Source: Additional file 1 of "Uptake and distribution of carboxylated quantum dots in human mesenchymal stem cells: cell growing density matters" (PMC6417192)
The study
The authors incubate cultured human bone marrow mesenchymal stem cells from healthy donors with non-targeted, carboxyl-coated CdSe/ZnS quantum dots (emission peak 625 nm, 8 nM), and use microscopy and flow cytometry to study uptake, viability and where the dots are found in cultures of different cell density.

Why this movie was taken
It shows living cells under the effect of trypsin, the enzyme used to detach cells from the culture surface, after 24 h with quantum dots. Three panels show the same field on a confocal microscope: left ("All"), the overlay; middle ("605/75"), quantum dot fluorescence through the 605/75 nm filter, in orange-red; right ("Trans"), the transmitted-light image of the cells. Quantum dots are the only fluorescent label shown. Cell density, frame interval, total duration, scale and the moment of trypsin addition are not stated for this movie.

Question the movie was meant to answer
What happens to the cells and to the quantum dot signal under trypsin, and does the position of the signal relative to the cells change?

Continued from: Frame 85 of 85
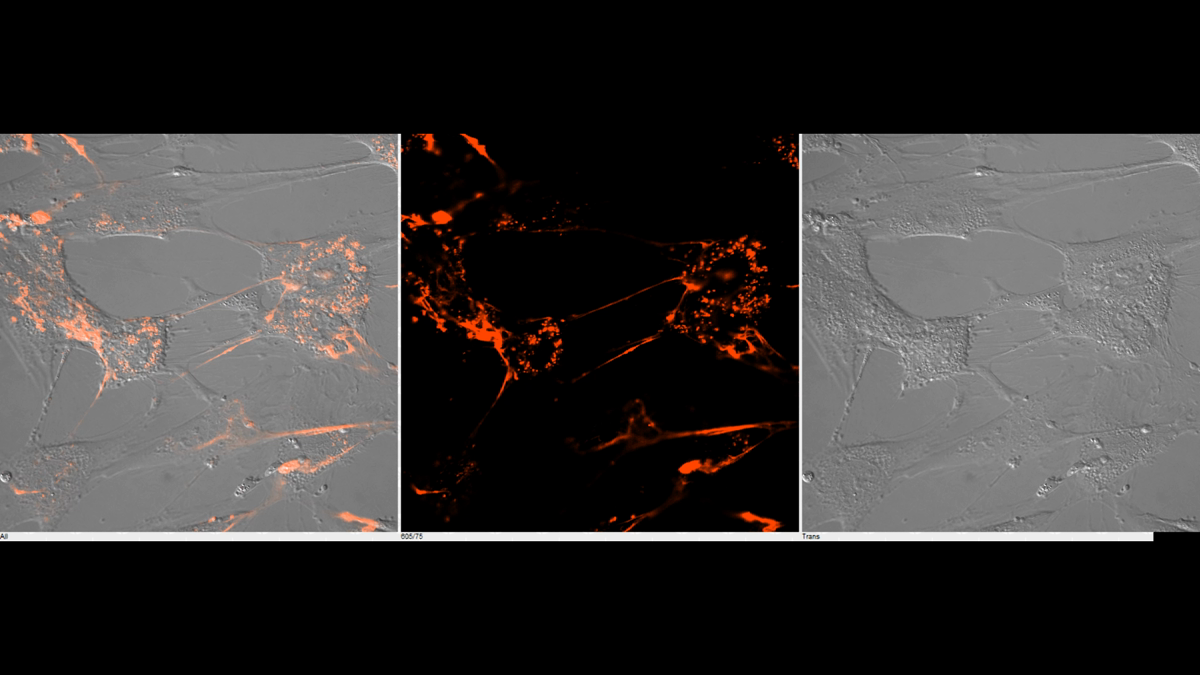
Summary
Mesenchymal stem cells stay spread because actomyosin pulls on integrins anchored to extracellular matrix. Trypsin cuts these attachments, so tension should draw the cells inward. At frame 1 quantum dots lie in two patterns: puncta in granular cytoplasm, probably late endosomes and lysosomes, as found for carboxylated dots in skin mesenchymal stem cells at 24 h [PMC5480321], and strands, cords or clumps at borders and between cells. The first granular cell, below the large gap, retracts from the first frames. Its margin facing the second cell withdraws steadily by about 8% of the field width, leaving short fibres, and slows after about frame 64. Around frames 19 to 25 a dot-free process of the second granular cell loses its far attachment; it is reeled in by about frame 49. The second cell's outer margin then moves inward, mostly after frame 37, and is still creeping at the end. No cell rounds up or detaches, so anchorage still resists contraction. The 85 frames hold 29 successive images; real times are unknown.

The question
The movie answers this in part. The cells retract partially and unevenly, and dot signal persists (total within about 6%), with no visible release. Puncta travel with their own cell: in the first cell they move about 6% of the field width, and the strip it vacates becomes dark. Bridging strands move 2% or less, so puncta and strands change position relative to each other. The clump beside the first cell shifts with the adjoining cytoplasm and is probably attached to it. By frame 55 the beaded process that the lower strand followed has bowed away, leaving most dots in a straight strand with no visible process beneath. This favours dots on matrix there, in line with the authors' captioned matrix staining in a companion movie, but a fibre too thin to see is possible. Without an untreated control of the same field, or the time of trypsin addition, trypsin is the probable cause, not a proven one.

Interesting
1. The lower dot-coated strand and the cell process beside it part company between frames 49 and 55. The separation is fairly sure; that the strand is fibronectin is a guess. Label fibronectin and plasma membrane live, repeat the trypsin, and see which label stays with the dots.

2. The two cells retract in sequence: the first from the start, the second mainly after frame 37, still moving as the first nearly stops. Differences in adhesion, contractility or protective matrix could explain this, or tension passed between cells through the strands. The order is fairly sure. Image paxillin and myosin light chain under trypsin or vehicle, and cut the strands with a laser to measure recoil.

3. The released process shortens smoothly over about 25 frames instead of snapping back. Active actomyosin contraction, or passive recoil slowed by drag and remaining adhesions, would both fit. The slow shortening is fairly sure; the mechanism is not. Compare its rate with and without blebbistatin, with a membrane label to follow where the membrane goes.

